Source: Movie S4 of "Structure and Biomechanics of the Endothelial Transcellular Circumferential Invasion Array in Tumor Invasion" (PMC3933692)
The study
The authors image cultured human endothelial cells (HUVEC monolayers) while MDA-MB231 breast cancer cells invade through them, in particular through the body of a single endothelial cell (transcellular invasion). They study the endothelial actin-myosin fibres around the invasion site, partly by cutting single fibres with a laser.

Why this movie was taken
It is a single ablation of a fibre in a straight part of the array bordering an invading cell, where there is a gap between the two cells; other movies cut curved fibres or fibres in resting cells. Green is GFP-RLC (myosin II regulatory light chain) in the endothelial cells, marking myosin in their fibres; red is the PKH26-labelled cancer cell. Single merged panel, live confocal imaging. A 405 nm laser was used at full power for 2 s; the white arrowhead and the word "Ablation" mark the target. The printed clock (h:mm:ss) runs from 0:00:00 to 0:12:08 over 30 frames. No scale bar is visible.

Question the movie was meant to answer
What, if anything, happens to the endothelial fibres and the shape of the invasion site after one fibre is cut?

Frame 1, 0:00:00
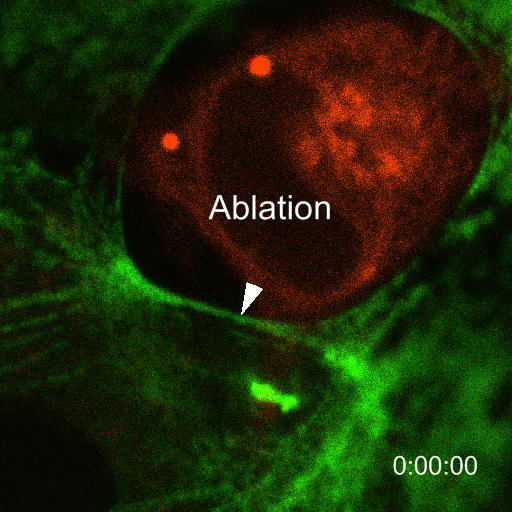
The endothelial cells have opened around an invading breast cancer cell, and myosin II-bearing fibres line the rim. Here GFP-RLC reports where myosin is, not how hard it pulls. In contractile cells generally, myosin II slides actin filaments to tension such bundles, and the load passes to adhesions and neighbouring fibres. A rim like this could therefore hold, narrow or reshape the opening, while the cancer cell may push back from inside.

At this moment the rim fibre is still continuous under the arrowhead, so no cut is visible yet. It runs nearly straight between two myosin-rich hubs, from which other fibres fan into the endothelium. To one side of the target the cancer cell does not fill the opening, so the fibre spans a gap there without visible support from it. A straight, unsupported course suggests that tension between the hubs sets this edge, though stiffness or attachment to the underlying cytoplasm could also keep it straight.

The PKH26-labelled cancer cell is mostly rounded, with a large dye-poor area that is probably its nucleus. It already reaches beyond the rim, however: a faint dye-bearing stalk runs from its base across the line of the fibre to a short, intense myosin-rich body. One optical plane cannot tell whether the stalk passes over, under or through the endothelial cell. The body is of uncertain identity; endothelial myosin gathered around the stalk is one guess.

The laser tests the rim: a loaded fibre should recoil at its cut ends within seconds and let the opening change shape, whereas a slack or well-anchored one should barely move.

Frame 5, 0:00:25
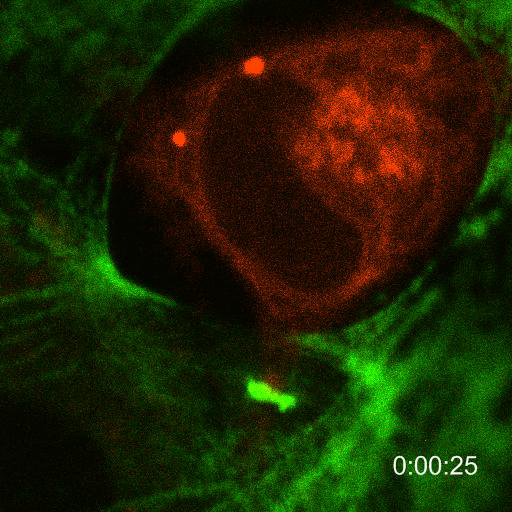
The laser has severed the rim fibre, and its rapid recoil shows that it was under tension. The fibre is still intact at 0:00:01, but by 0:00:05 two myosin-bearing stumps face each other across a wide break. Bleaching or vaporised material could account for some lost GFP-RLC, but not for the two hubs moving apart, by about 7% of their spacing at 0:00:05 and 11% at 0:00:25. The fibre had therefore been pulling them together. The slowing resembles the viscoelastic retraction of cut stress fibres in other cells (PMC4559901), with remaining fibres and adhesions probably taking up the load.

The endothelial opening becomes about a tenth wider near the gap as the side rim moves outward and the cut edge sags. In toxin-induced endothelial tunnels, cutting the actomyosin-lined edge also lets the hole widen toward the cut before it settles (PMC5490010).

The cancer cell stays largely rounded and does not surge through the break. Its faint stalk to the myosin body was there before the cut and grows no longer; it only looks clearer and slightly thicker where the fibre no longer crosses it. PKH26 brightens at the myosin body from 0:00:15, probably a granule coming into view within the stalk.

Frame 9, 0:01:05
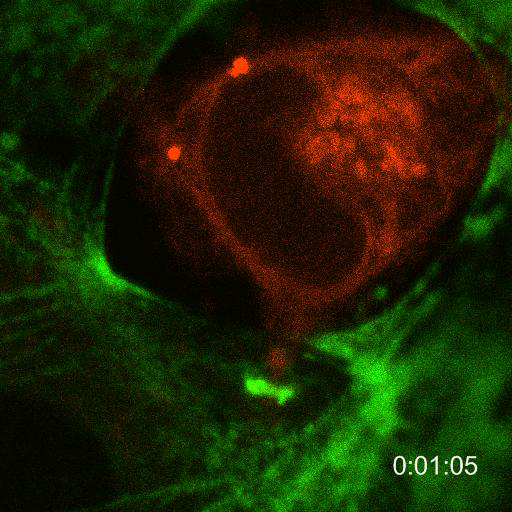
The recoil runs out in this interval: the hubs ease apart by only another 2 to 4% of their spacing, mostly before 0:00:45, then hold still. Most of the stored tension was therefore released in the first half-minute, and the remaining network has found a new balance. Both myosin-bearing stumps shorten only slightly more and stay apart, with no GFP-RLC bridge yet re-forming between them. The opening's side edges ease outward a little, so the remaining rim still holds a broad, rounded hole. The hubs and their radiating fibres persist, probably because adhesions and neighbouring bundles now carry the load.

The cancer cell keeps its stalk across the break, but neither lengthens it nor broadens its neck. A PKH26-rich knob separates from the myosin body by about 0:00:35 and by 0:01:05 lies a little way back along the stalk, toward the cell. That rearward course fits a granule carried inside the stalk better than an advancing tip, and argues against progressive invasion, though a focus change remains possible. The cell is active meanwhile: other dye-bright granules, probably endocytic vesicles, shift near its edge and its contour flexes around the gap.

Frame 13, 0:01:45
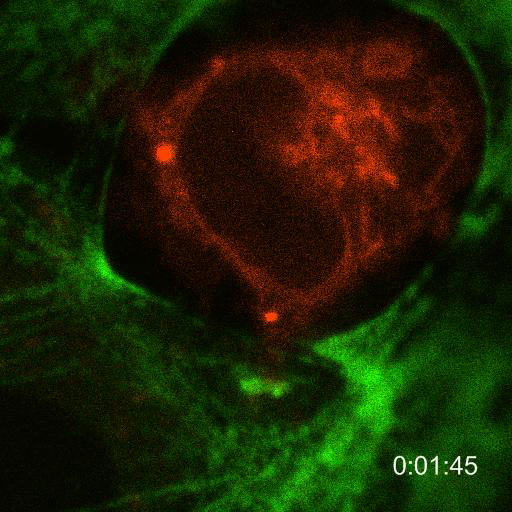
The endothelial network is no longer recoiling and has begun to reverse: the intact rim farthest from the gap moves inward from about 0:01:25, and the larger hub eases in with it while the smaller hub stays still. The two hubs come back together by about 2% of their spacing, and the opening narrows slightly from that side, although no GFP-RLC bridge joins the stumps. Residual tension in the remaining rim could pull it in now that the cut fibre no longer balances it, or the rim may be following the cancer cell as it shifts; the frames cannot separate pulling from following.

The cancer cell, nucleus included, moves steadily toward the gap side and reaches the rim there with a broad extension. Its stalk still reaches the myosin body without advancing. At 0:01:15 the knob is gone from the stalk and a brighter PKH26 granule sits in the neck, closer to the cell body. This is most simply the same granule after a quick step, and it edges further back by 0:01:45, as rearward transport or membrane retrieval would produce.

The intense myosin body dims gradually and splits into two spots while the hubs stay bright, arguing against general bleaching; myosin could be leaving it, or it is slipping out of focus.

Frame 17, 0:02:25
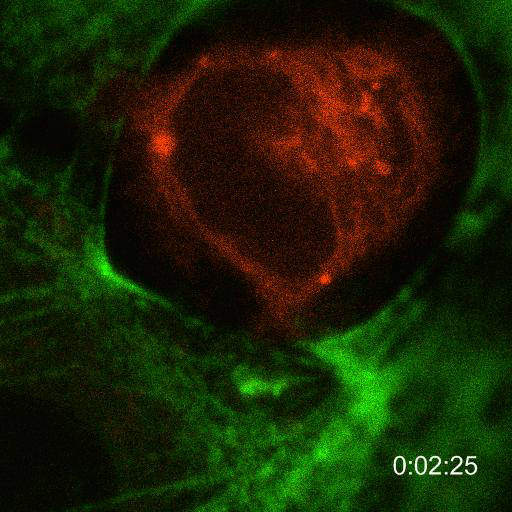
The cancer cell is withdrawing the stalk it held across the rim rather than invading along it. The stalk still reaches the myosin body at 0:01:55, clears most of that path by 0:02:05, then shortens and blunts until its tip lies near the opening's edge. Contraction of the cell's own cortex could drive this. The cut may have triggered it, but the delay of nearly two minutes leaves chance possible. The cell also draws its far side away from the intact rim and shifts its nucleus slightly toward the gap side, where its extension now overlaps the thin rim more clearly. The far rim eases inward even as the cell leaves it, so direct attachment to the cell is a less likely cause than residual endothelial tension.

The bright granule leaves the neck by 0:01:55, and a similar one appears along the cell flank; if it is the same granule, motor transport could explain so quick a move.

The larger endothelial hub keeps easing inward with the far rim, while the smaller hub holds its place. The myosin body stops dimming, which weakens the idea of steady myosin loss. Faint GFP-RLC strands now flank it and extend along the cut edge, possibly early reassembly, but no continuous fibre has re-formed.

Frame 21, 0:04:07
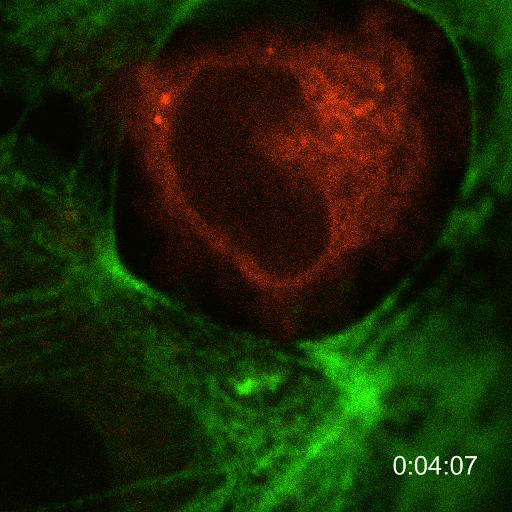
The endothelium has moved from passive recoil to closing: the opening now narrows from both sides. The two hubs that sprang apart at the cut drift back toward each other and the side rims follow, gradually, over about a minute and a half. Opposite sides move in opposite directions, so stage drift cannot explain it. Myosin II in the surviving bundles is probably drawing the rim in, although spreading of the endothelial edge could also contribute.

Between the stumps, GFP-RLC-bearing cytoplasm with fine strands fills much of the dark zone around the myosin body, making the cut edge better defined. This fits early cortical repair, but no thick fibre bridges the break. The myosin body dims and brightens again, so its earlier fading was probably partly a focus effect.

The cancer cell does not exploit the cut. Its pointed, dye-rich base rounds up beneath the nucleus, leaving only a faint veil toward the break, while dim, changing protrusions appear on its other flank. Since the cell is not filling the space, it is unlikely to be what draws the rim inward.

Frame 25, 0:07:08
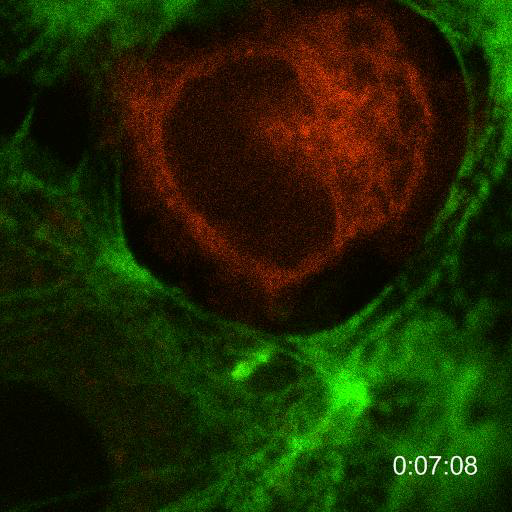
The endothelium keeps closing the breach slowly and is giving it a new margin. The two hubs drift a little closer together, while the cut edge and the myosin body beneath it move toward the cancer cell, most clearly after 0:05:08. By 0:07:08 the sagging edge is a smoother, shallower arc, with thin GFP-RLC strands along much of it. This fits a cortical actin-myosin band assembling under renewed tension, but the signal stays faint near the middle, so the original thick fibre is not restored.

The myosin body lengthens and tilts toward the rim as a dark, rounded pocket becomes distinct beside it; this could be a vacuole or a thinned area of cytoplasm. Along the far side, the thin rim fibre persists and parallel myosin-bearing bundles stand out more clearly behind it. This suggests that the intact side is being reinforced, although bundles coming into focus could contribute.

The cancer cell's base stays put and its veil toward the break fades. Two bright granules merge or overlap at 0:04:37, then fade over the next minute and a half. It still shows no advance through the cut.

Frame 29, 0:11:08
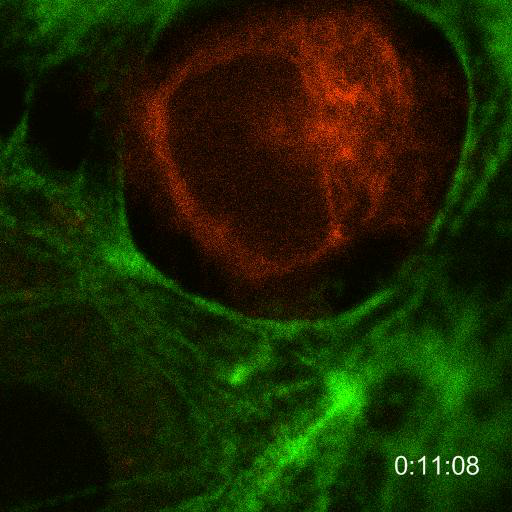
The endothelium has now rebuilt a continuous myosin-bearing margin across the cut. GFP-RLC, previously faint near the middle of the arc, joins into an unbroken band by 0:10:08 and is stronger along the flanks by 0:11:08. Myosin II is probably assembling with cortical actin there, and the edge moves slightly further toward the cancer cell, as expected if the band bears tension. This repair follows a new curved path rather than restoring the straight fibre between the hubs, which barely move.

Behind the edge, the dark pocket loses its clear outline as fine strands cross it, making a stable vacuole less likely. The myosin body fades from its rimward end after 0:09:08; its material may be joining the new network, though focus could contribute. One hub's bundle leading away from the opening becomes more compact, perhaps an anchoring cable under load.

The cancer cell's base blunts, while a broad, dim PKH26 veil returns from 0:09:08 and reaches the new rim without visibly crossing it.

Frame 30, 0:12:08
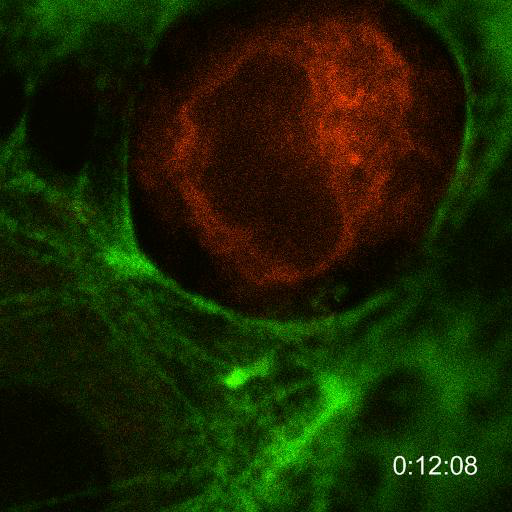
The endothelium's new margin now holds its shape, while the cancer cell is still remodelling inside it. The myosin II-bearing arc stays continuous and curved and the smaller hub stays in place. The side rim near it eases slightly inward, and the larger hub shifts a little toward the cancer cell's side, so some tightening continues. Repair has therefore restored a boundary, but not the original straight, thick fibre.

Facing that side rim, the cancer cell's PKH26-rich layer moves inward and kinks against the probable nucleus, which narrows there and bulges on its opposite, lower side. The rim does not touch this layer, and a dim veil of cytoplasm lies between them, so internal cortical contraction or nuclear rotation is likelier than direct squeezing, though a focus shift could contribute. The cell still does not cross the repaired edge.

The myosin body brightens again, weakening my suggestion that its material was joining the new network. The anchoring bundle also looks more diffuse, so its earlier compaction was not a lasting reinforcement.

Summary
The endothelial cells surround an invading cancer cell with a myosin II-bearing rim, whose fibres run between hubs anchored in the wider network. Before the cut, one fibre spanned a gap beside the cancer cell in a nearly straight line, and a faint cancer-cell stalk already crossed its line to reach an intense myosin body. By 0:00:05 the fibre had snapped: its stumps and hubs sprang apart, the cut edge sagged and the opening widened. Recoil was nearly over by about 0:00:45, as remaining bundles and adhesions probably took up the load.

The far rim and larger hub then moved inward from about 0:01:25, and both hubs were drawing together by 0:04:07, regaining their pre-cut spacing between about 0:04:37 and 0:07:08. Faint GFP-RLC strands collected along the sagging edge and formed a continuous curved band by 0:10:08, still present at 0:12:08. Myosin-driven tension probably closed and rounded the opening, although endothelial spreading could have helped. The cancer cell did not push through the break. A dye-rich granule moved back along its stalk, the stalk was withdrawn between 0:01:55 and 0:02:25, and the cell kept remodelling without visibly crossing the new margin.

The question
Cutting the straight fibre makes it recoil and changes the invasion site. The hubs separate by about 11% and the opening widens between 0:00:01 and 0:00:25, which clearly shows that the fibre was under tension. The site then recovers: it narrows from about 0:01:25, a myosin-bearing edge forms, and by 0:12:08 it is rounder than at 0:00:00. The original straight fibre does not return. In the study's resting-cell movie the cut fibre had not returned after about 11 minutes either, and there no new band formed along the cut, so this margin repair may belong to the invasion rim; that compares one cut with one.

The movie answers clearly for this one fibre and only partly for the mechanism. It shows one cut in one optical plane, with no off-fibre laser control, force measurement or actin label, so it cannot separate renewed contraction from spreading or general wound repair.

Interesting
1. The opening ends about 9% narrower across the level of the gap than before the cut (0:00:00 versus 0:12:08), although its visible area is only slightly smaller. The endothelium may over-tighten after losing a fibre, perhaps through local RhoA activation, which drives actomyosin confinement of endothelial pores around leukocytes (PMC4737874). I am moderately sure of the narrowing, since focus shifts could contribute, and unsure of the cause. Z-stacks, a RhoA sensor, ROCK inhibition and a second cut through the new arc would test it.

2. The cancer cell's stalk is present before the cut, persists until 0:01:55 and is largely withdrawn by 0:02:25, before the myosin band is continuous. Rim release may prompt the cell to pull back, or the stalk may have been due to retract anyway. I am fairly sure of the retraction and unsure that the cut caused it. Imaging cancer-cell membrane and myosin in 3D, for several minutes before and after on-fibre and off-fibre cuts, would help.

3. The intense myosin body lies on the stalk's path and dims before and during its withdrawal, but it persists afterwards, tilting and brightening again. It could be endothelial myosin gathered around the stalk, a contractile node or a GFP-RLC aggregate; I am unsure. FRAP and F-actin or phospho-RLC staining would distinguish these.

